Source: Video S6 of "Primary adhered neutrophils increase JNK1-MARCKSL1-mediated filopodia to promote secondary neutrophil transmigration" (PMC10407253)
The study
The authors image cultured human endothelial cells and neutrophils to study endothelial signalling while neutrophils attach to and cross the cell layer. To follow kinase activity in single living cells they use kinase translocation reporters (KTRs).

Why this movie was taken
It is a test of a newly made reporter line, without neutrophils. Blood outgrowth endothelial cells (BOECs) stably express three proteins from one plasmid, shown side by side in greyscale: left, H2A-mScarlet, marking nuclei; middle, ERK-KTR-mNeonGreen; right, Akt-KTR-mTurquoise2. Each KTR moves from nucleus to cytoplasm when its kinase becomes more active, so the cytoplasm/nucleus brightness ratio is the readout. Cells were kept in basal medium for 4 h beforehand. TNFα (10 ng/mL), an inflammatory stimulus, is added at about 20 min; the label "+TNFa" marks its presence. Confocal time-lapse, nominally one frame every 30 s; the printed clock (min:sec) runs from 00:00 to 39:26. Scale bar 50 µm.

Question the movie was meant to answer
Does the distribution of each reporter between nucleus and cytoplasm change after TNFα is added and, if so, when and in which cells?

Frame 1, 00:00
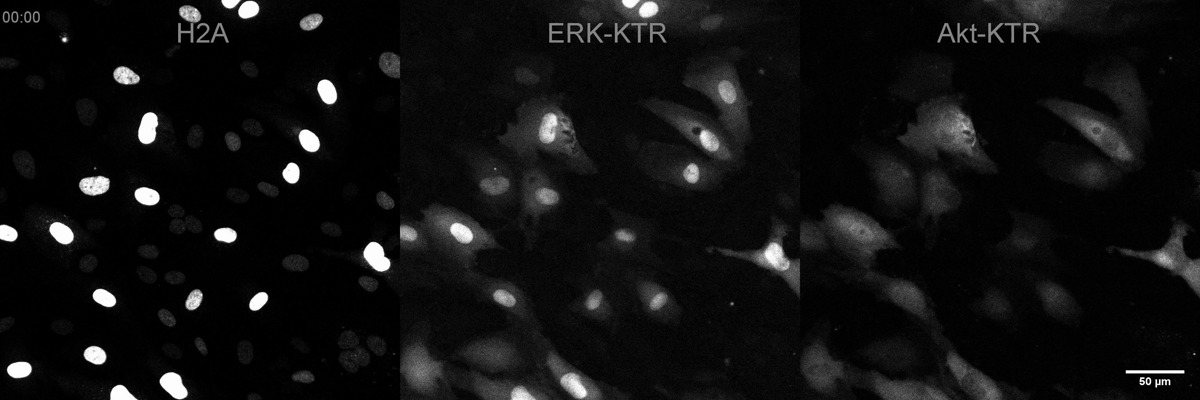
These are human blood outgrowth endothelial cells growing as a layer, each able to report two kinases at once. A KTR carries a docking site for its kinase plus import and export signals that phosphorylation tunes: when the kinase is quiet the reporter collects in the nucleus, and when it is active the reporter is exported, usually within minutes. ERK lies downstream of Ras–Raf–MEK and Akt downstream of PI3K, and growth factors normally feed both. TNFα acts through TNF receptors, best known for NF-κB, JNK and p38 signalling, so the test is whether it also reaches ERK or Akt here.

After 4 h in basal medium, ERK activity appears low in most readable cells, because ERK-KTR is concentrated in oval nuclei that match H2A. The cells are not uniform: a few toward the lower left show diffuse ERK-KTR without a bright nucleus, probably from higher residual ERK activity. Akt-KTR fills the cell bodies with little nuclear enrichment, which suggests some basal Akt activity, or simply this sensor's resting balance. The H2A nuclei look like interphase nuclei. Their brightness varies widely, and many dim ones have no visible KTR, so only the stronger expressers can report.

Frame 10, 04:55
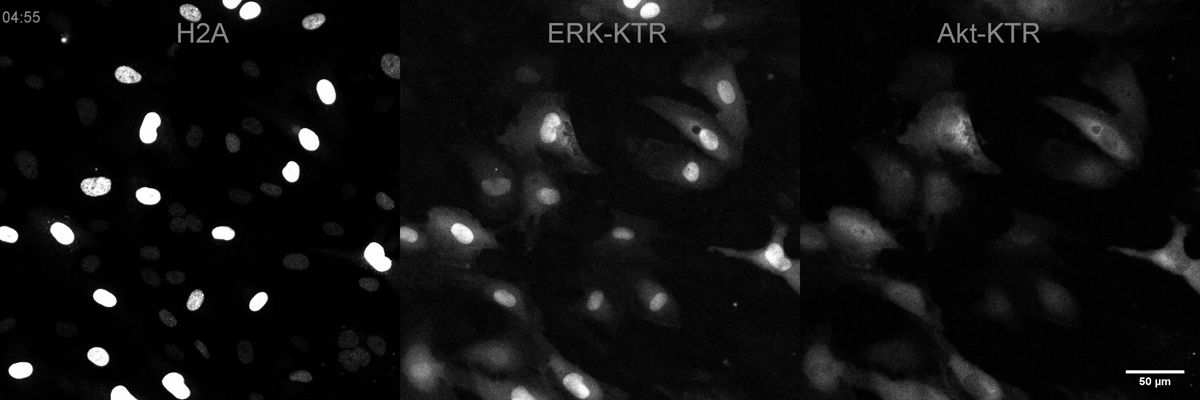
The endothelial cells hold a largely steady signalling baseline through these first five minutes before TNFα. ERK-KTR stays concentrated in the same H2A-marked nuclei, so ERK remains quiet in most reporting cells, with no visible activation pulse. The diffuse lower-left cells are less fixed: ERK-KTR gathers slightly in their nuclei, from about 1.3 to 1.5 times the nearby cytoplasm. That direction means import, so their ERK activity is probably easing a little, which supports the idea that they began with some residual activity. Akt-KTR keeps its even spread between nucleus and cytoplasm.

KTR import and export work within minutes, so this interval is long enough to have shown a strong change. The steadiness elsewhere probably means that kinase and phosphatase activities are balanced while the reporter keeps shuttling.

The cells are not inert: several nuclei drift slightly, and the broad cell in the upper left subtly reshapes its edge, as living endothelial cells do. In the elongated upper-right cell, the dark hole beside the nucleus excludes both KTRs and has no H2A, so it is probably a vacuole, not a nucleus emptied of reporter.

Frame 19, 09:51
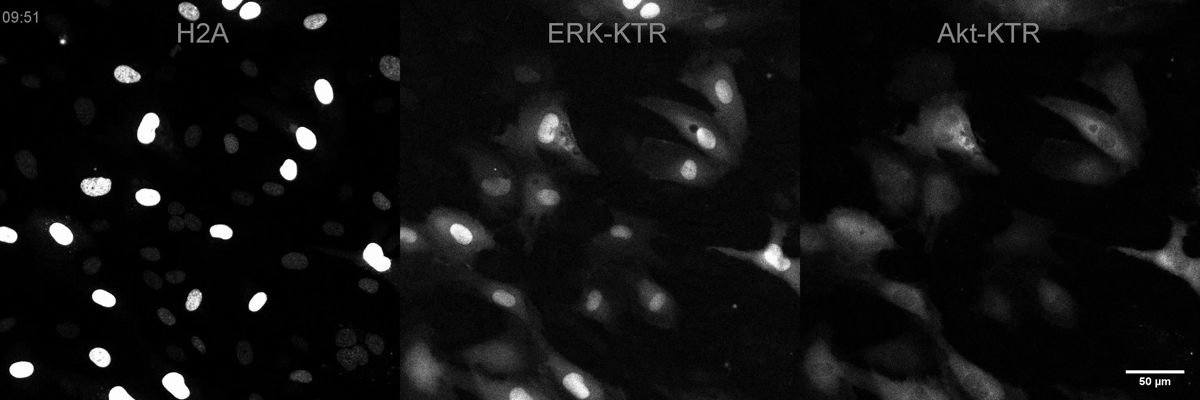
Some endothelial cells begin to export ERK-KTR without any stimulus at nearly ten minutes, about halfway to TNFα, while others stay unchanged. In the two lower central cells, the lowest of the three upper-right neighbours and the cell at the left edge, the nucleus still stands out but less than at 04:55; in the central pair its ratio to nearby cytoplasm falls by about 15–20%. The triangular cell and the two upper members of the upper-right group hold their contrast, so one field-wide loss of focus or bleaching explains this poorly. A small rise in ERK activity is the likelier reading. Akt-KTR shows only a slight dip in a few of these cells.

The cells keep moving too. The three upper-right nuclei creep 2–3 µm toward the middle of the field while many others stay put, so this is local movement rather than stage drift. Actomyosin and microtubule forces probably drive it. All three move alike, but only the lowest starts to lose nuclear ERK-KTR, so movement by itself does not set ERK activity. The vacuole-like hole persists beside its nucleus, supporting the earlier reading.

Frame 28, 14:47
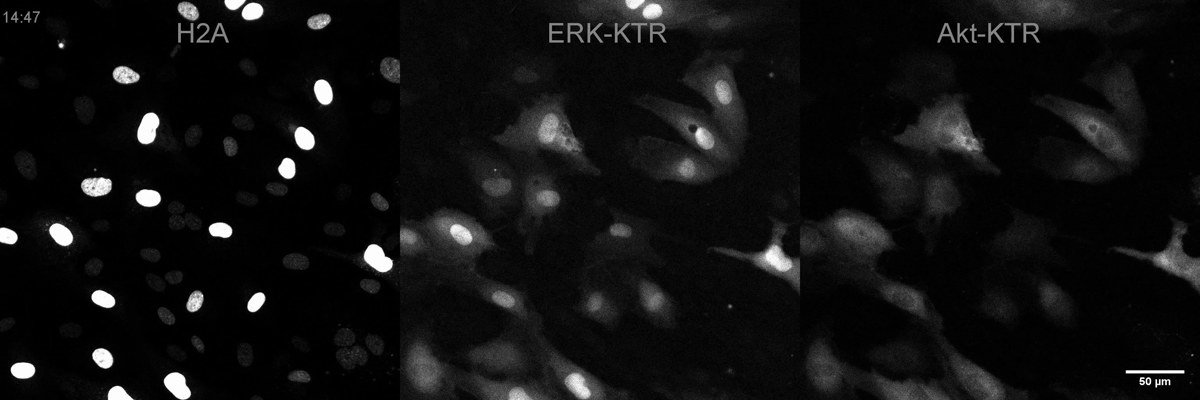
A subset of endothelial cells now passes through a partial ERK activation, five minutes before TNFα. The central pair, the lowest upper-right neighbour and the left-edge cell have lost roughly a third or more of their nuclear contrast since the start, and the triangular and elongated lower-left cells have lost less. In the pair, that neighbour and the left-edge cell, nuclear ERK-KTR falls while the surrounding cytoplasm gains, as export predicts. The two upper members of the upper-right group and the right-edge cell hardly change, and Akt-KTR stays equally sharp, so focus or bleaching alone is a poor explanation. Spontaneous ERK pulses are known in other cultured cells (PMC9573968); light or handling could also contribute here. Whatever the trigger, this cannot be a response to TNFα.

The triangular cell is less certain, because its thin margin also becomes clearer with both KTRs, so spreading could contribute. That margin is probably a lamella, the thin, actin-driven sheet that endothelial cells extend and withdraw without stimulation. Akt-KTR shows only a slight decline in nuclear share, with no clear export. H2A nuclei show no mitosis or fragmentation, and the upper-right group creeps only another micrometre or two.

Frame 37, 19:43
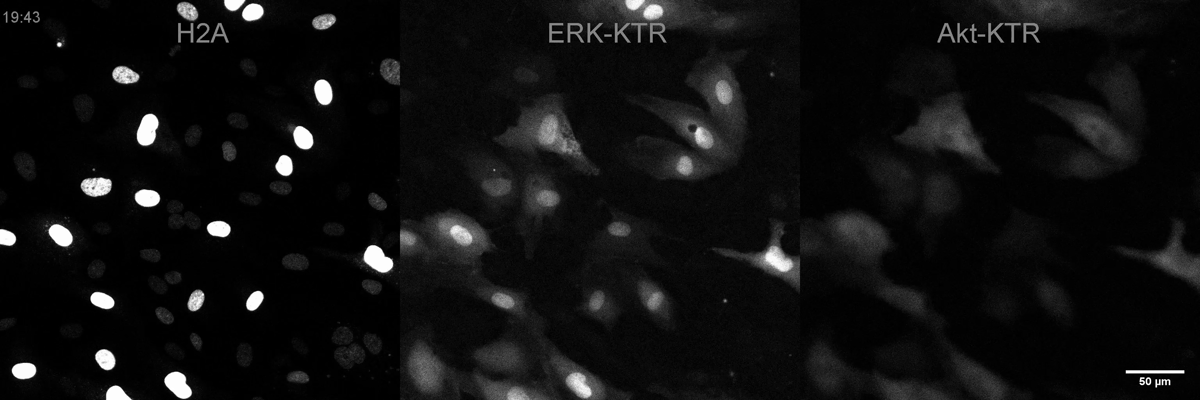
The endothelial cells approach TNFα addition with ERK settling again in the cells that had pulsed. ERK-KTR rebuilds in the nuclei of the lowest upper-right neighbour, the central pair, the elongated lower-left cell and, slightly, the left-edge cell. Such reversal within about five minutes fits dephosphorylation and re-import, so the earlier dip was probably a small ERK pulse rather than a lasting change. The triangular cell and the rounded left-hand cell do not recover; their nuclei keep drifting toward their cytoplasm, so this baseline is not flat.

Akt-KTR holds its spread through 19:10, then abruptly dims and blurs in every cell at 19:43, and even the vacuole-like hole loses its edge. ERK-KTR and H2A stay sharp at that same time point. Export to the cytoplasm would leave darker nuclei and a retained cytoplasmic signal, so this is a brief focus disturbance confined to the Akt image, perhaps from starting to handle the dish, not Akt signalling.

H2A nuclei stay intact, and the lowest upper-right nucleus creeps about 3 µm while its two neighbours barely move. There is no TNFα label yet.

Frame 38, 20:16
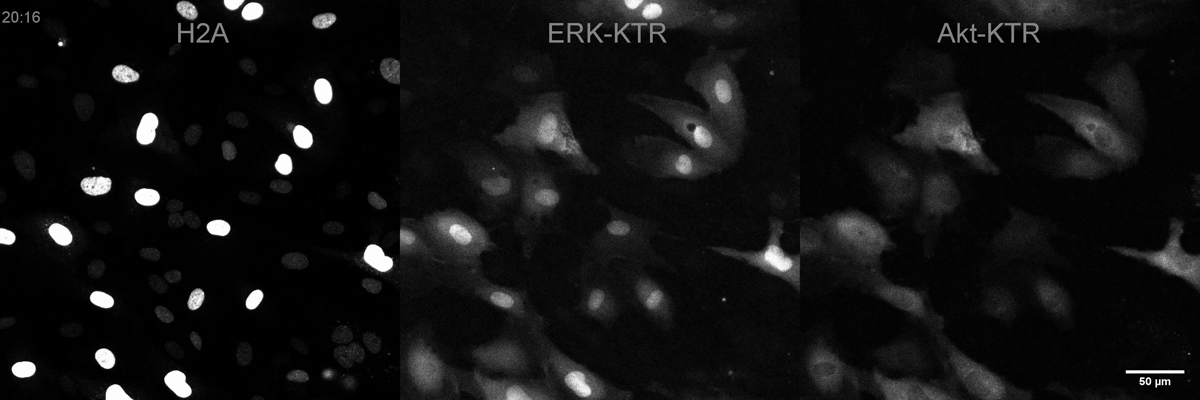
The endothelial cells show no kinase response yet at the TNFα boundary, although fluid has probably just been added. The label is still absent, but bright H2A-positive bodies, probably from a detached or dead cell, have drifted in beside the clustered pale nuclei since 19:43, and the background lifts in all three channels. The resident H2A nuclei are unchanged.

Akt-KTR regains brightness and fine detail in many cells at once, including the grainy region beside the triangular cell's nucleus and a small dark spot, probably a nucleolus, inside the nucleus of the rounded left-hand cell. Nuclear–cytoplasmic shuttling would redistribute the reporter, not restore detail everywhere within about half a minute, so this supports the focus explanation for the earlier blur. Akt-KTR is slightly lower in the nucleus than in the cytoplasm of the elongated upper-right cell and the far lower-left cell, as it was before the disturbance, so this more likely reflects differences in basal Akt activity or sensor balance than new export.

ERK-KTR stays nuclear in most reporting cells, and the cells that dipped earlier are still rebuilding their nuclear signal, so ERK is quiet.

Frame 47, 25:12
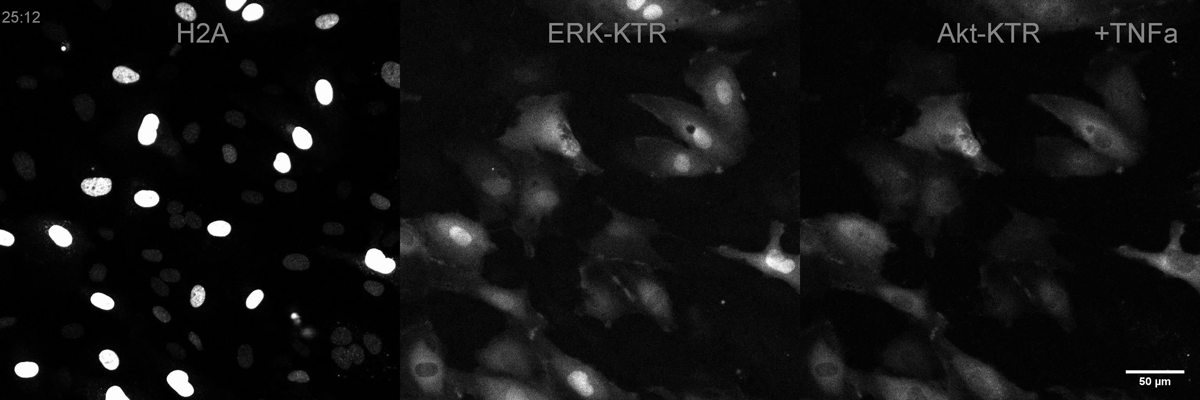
The endothelial cells now activate ERK within minutes of TNFα, but unequally. ERK-KTR first becomes slightly more nuclear, until about 21:54, so reimport from the earlier pulse or a brief effect of the fluid change comes before export. The reporter then leaves the far lower-left and left-edge nuclei and the central pair first: these are half-way through their change by about 23:30–24:00. By 25:12 the triangular cell, the central pair and an elongated lower-left cell have lost most of their nuclear peak. The far lower-left nucleus, already darker than its cytoplasm by 23:33, shows that its earlier diffuse pattern meant intermediate export, not maximal activity. The rounded left-hand cell and the lowest bright cell keep nuclear reporter, while the upper-right group shows partial loss.

H2A stays sharp in the same nuclei, so this is phosphorylation-driven export rather than focus or bleaching. In other cells, TNF receptors can reach ERK through IKK, TPL2 and MEK (PMC7381748), a plausible route here.

Akt-KTR shows no comparable general shift; its darker far lower-left nucleus was already faintly visible before TNFα. Thin bright seams appear along the central pair's contacts from about 22:00 in ERK-KTR and then in both reporters, probably overlapping or ruffling margins.

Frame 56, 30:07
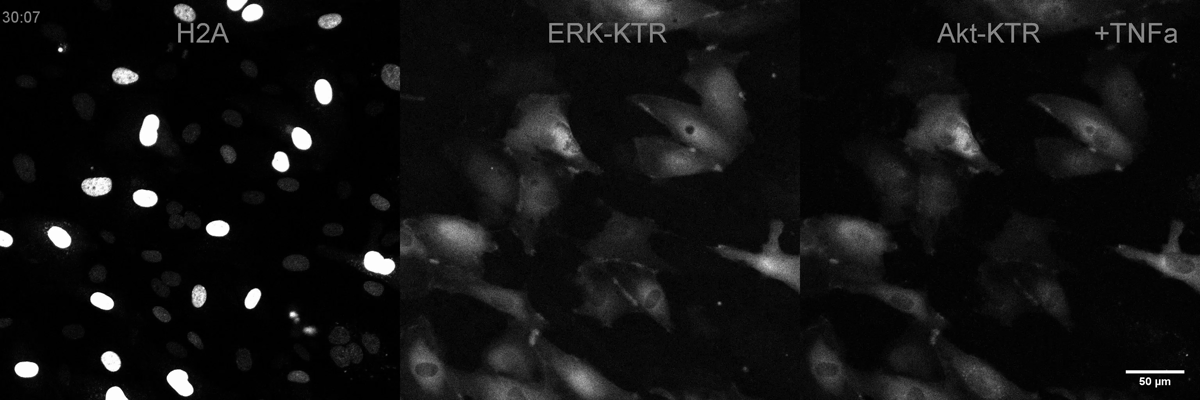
The endothelial layer turns what looked like a partial ERK response into a nearly population-wide one, about ten minutes after TNFα. The cells I listed as holdouts were only slower: the upper-right group, the rounded left-hand cell, the lowest bright cell and the right-edge cell pass half-way through their loss at about 25:30–28:00. Most still fade at 30:07, and the right-edge and lowest bright cells keep a modest nuclear excess. Several others go beyond evenness, with the right-hand nucleus of the central pair darker than its cytoplasm from about 26:17. It and the far lower-left nucleus stay dark to 30:07, so ERK activity shows no decline yet.

The staggered timing probably reflects cell-to-cell differences in receptor number, upstream kinases or phosphatases; the cells that pulsed before TNFα are mostly among the first. Without a mock addition, a contribution from fluid handling can't be excluded, since flow can also activate ERK (PMC13440619).

Akt-KTR shows no matching change in most of these cells, though the elongated lower-left nucleus begins to look darker. General nuclear leakage is unlikely. Bright margin patches now appear at more contacts, including beneath the triangular cell's pointed end. Resident H2A nuclei remain intact, with no sign of apoptosis.

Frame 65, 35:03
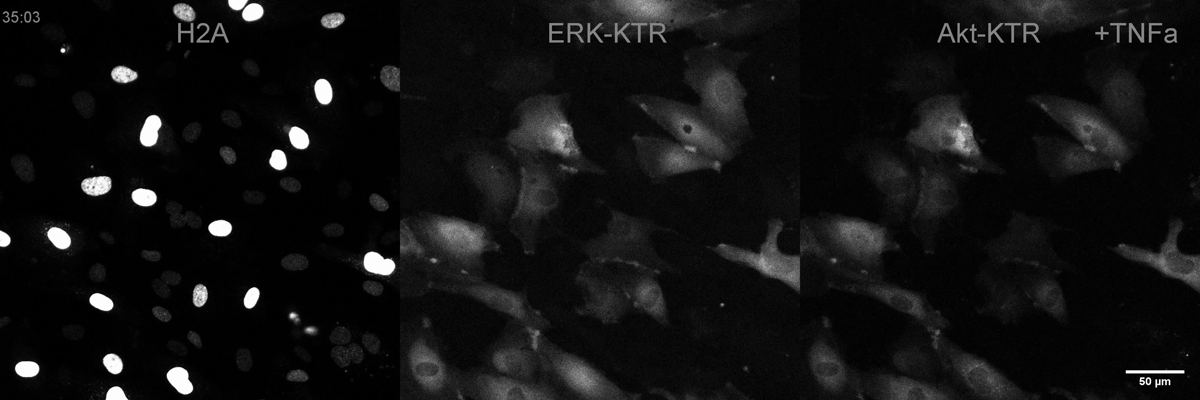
The endothelial cells keep ERK active about 14 minutes after TNFα, but the earliest responders start to relax while the slowest are still exporting. The right-edge cell and the elongated upper-right cell lose their remaining nuclear excess. The cell below the triangular one shows a clear dark nucleus by 32:19 and deepens further, and the far lower-left nucleus stays darker than its cytoplasm. Active MEK probably still outweighs the phosphatases that switch ERK off in most cells.

The right-hand cell of the central pair goes the other way: ERK-KTR begins to return to its dark nucleus by 35:03, and a similar slight return occurs in its left-hand partner and in the left-edge cell. Nuclear Akt-KTR does not rise with it in the pair, so thickness or focus is a poor explanation and early ERK decline is likely.

Akt-KTR makes no abrupt shift, but its nuclear share keeps slipping, most clearly in the elongated lower-left cell, whose nucleus is now plainly darker than its cytoplasm.

Bright patches grow in both reporters where the elongated upper-right cell meets its lower neighbour, and the triangular cell's pointed end reshapes. These are probably ruffles or overlaps. H2A nuclei remain intact.

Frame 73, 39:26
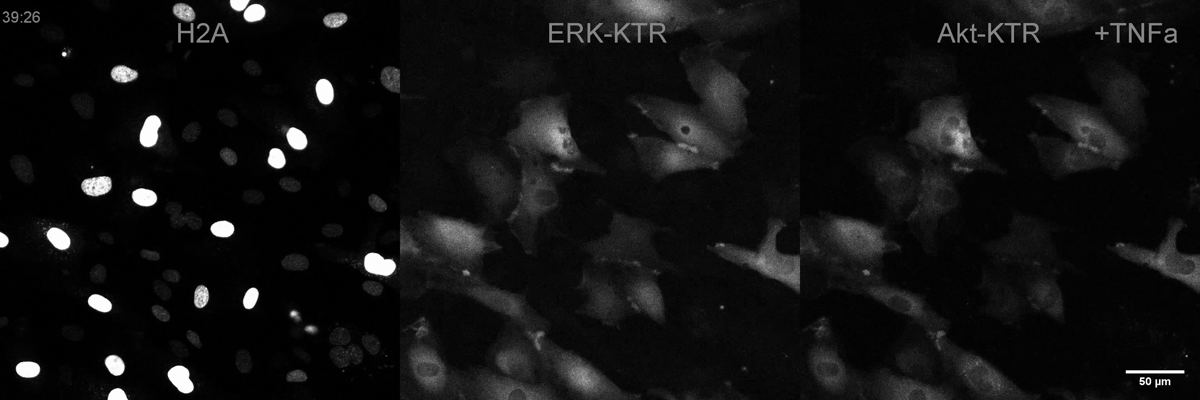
The endothelial cells end with ERK still active in most of them, about 19 minutes after TNFα, but a few early responders are partly switching off. The far lower-left cell and the cell below the triangular one still hold ERK-KTR-poor nuclei, so MEK input there probably still exceeds phosphatase activity. In the central pair and the left-edge cell, which were among the first to respond, the dark nuclei refill to about the level of their cytoplasm or slightly above. In the pair nuclear ERK-KTR rises and nuclear Akt-KTR does not, so this is real re-import and probably a partial fall in ERK activity, well short of the original bright nuclei.

Akt-KTR now outlines darker nuclei in the triangular, elongated upper-right, elongated lower-left and right-edge cells. Its nuclear share has fallen slowly in every readable cell since TNFα, typically by about a tenth, and by a quarter or more in a few. This fits a weak, late Akt response, but a similar decline began before TNFα and the Akt image sharpens, so the cause is unsettled.

Motility continues: the triangular cell's ruffle-like patch beneath its pointed end becomes more distinct, and small dark spots beside its nucleus, perhaps vesicles, exclude ERK-KTR. H2A nuclei stay intact.

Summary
These endothelial cells hold ERK and Akt reporters in a shuttling balance between nucleus and cytoplasm, and phosphorylation by each kinase tips its reporter outward. In basal medium ERK-KTR sits in H2A-marked nuclei in most readable cells, but the baseline is not flat: between about 09:00 and 15:00 a subset exports part of its ERK-KTR, and several of these cells take it back by 20–22 min. TNFα is added at about 20 min, probably between 19:43 and 20:16, when loose H2A-positive bodies drift in and the background lifts; its label appears at 20:49. ERK-KTR becomes slightly more nuclear until about 21:54, then leaves. Individual cells pass half-way between about 23:30 and 28:00, and the slowest finish only around 32–38 min.

Most nuclei stay depleted or even to 39:26, so kinase input probably still outweighs the phosphatases, but several early responders partly refill. TNF receptors can reach ERK through IKK, TPL2 and MEK in other cells (PMC7381748); this movie does not test the route. Akt-KTR drifts out only slightly. Resident nuclei stay intact while cells creep and reshape their edges.

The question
Yes for ERK-KTR: in all 18 readable cells it shifts from nucleus toward cytoplasm, half-way about 3–8 minutes after TNFα. The mean nucleus/cytoplasm ratio falls from about 2.4 to 0.9. Comparing 21:54 with 30:07 and 35:03 shows this; 25:12 shows the staggering. The central pair and left-edge cell partly return by 39:26.

For Akt-KTR the answer is a small, slow shift. The nuclear share falls in all 18 cells after TNFα, by about a tenth at the median, most clearly in the elongated lower-left cell (compare 19:10 with 39:26). A similar decline began before TNFα and the Akt image sharpens afterward, so it cannot be assigned to TNFα. ERK-KTR signal leaking into the Akt channel is an unlikely cause, because nuclear Akt-KTR does not rise when ERK-KTR refills the central pair's nuclei. Dim cells cannot be read. Without a mock addition or inhibitor, the timing supports TNFα as the cause of the ERK response but does not prove it.

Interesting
1. Cells that pulsed ERK before TNFα (09:51, 14:47) tend to answer it sooner: across 18 cells, a deeper baseline dip goes with an earlier half-time (rank correlation 0.67). A pre-activated pathway might need less input, or both may follow expression level or focal height. I am fairly confident of the association in this field, not of the cause. Many more cells, mock addition and brief MEK inhibition before TNFα would test it.

2. Early responders also tend to be the ones that partly recover (central pair, 30:07 against 39:26). Negative feedback or phosphatases could explain this, but slower cells had less time to recover before filming ended. Longer recording, with phosphatase or feedback inhibitors, would test it.

3. Cell margins gain bright patches in both reporters after TNFα, along the central pair's contacts (25:12, 30:07), between upper-right neighbours (39:26) and at several other edges. Shared signal suggests ruffling or overlap, perhaps early junction remodelling. The onset within minutes is suggestive, but edges moved beforehand and fluid was added. Actin and VE-cadherin imaging in z-stacks, with mock addition and MEK inhibition, would test it.

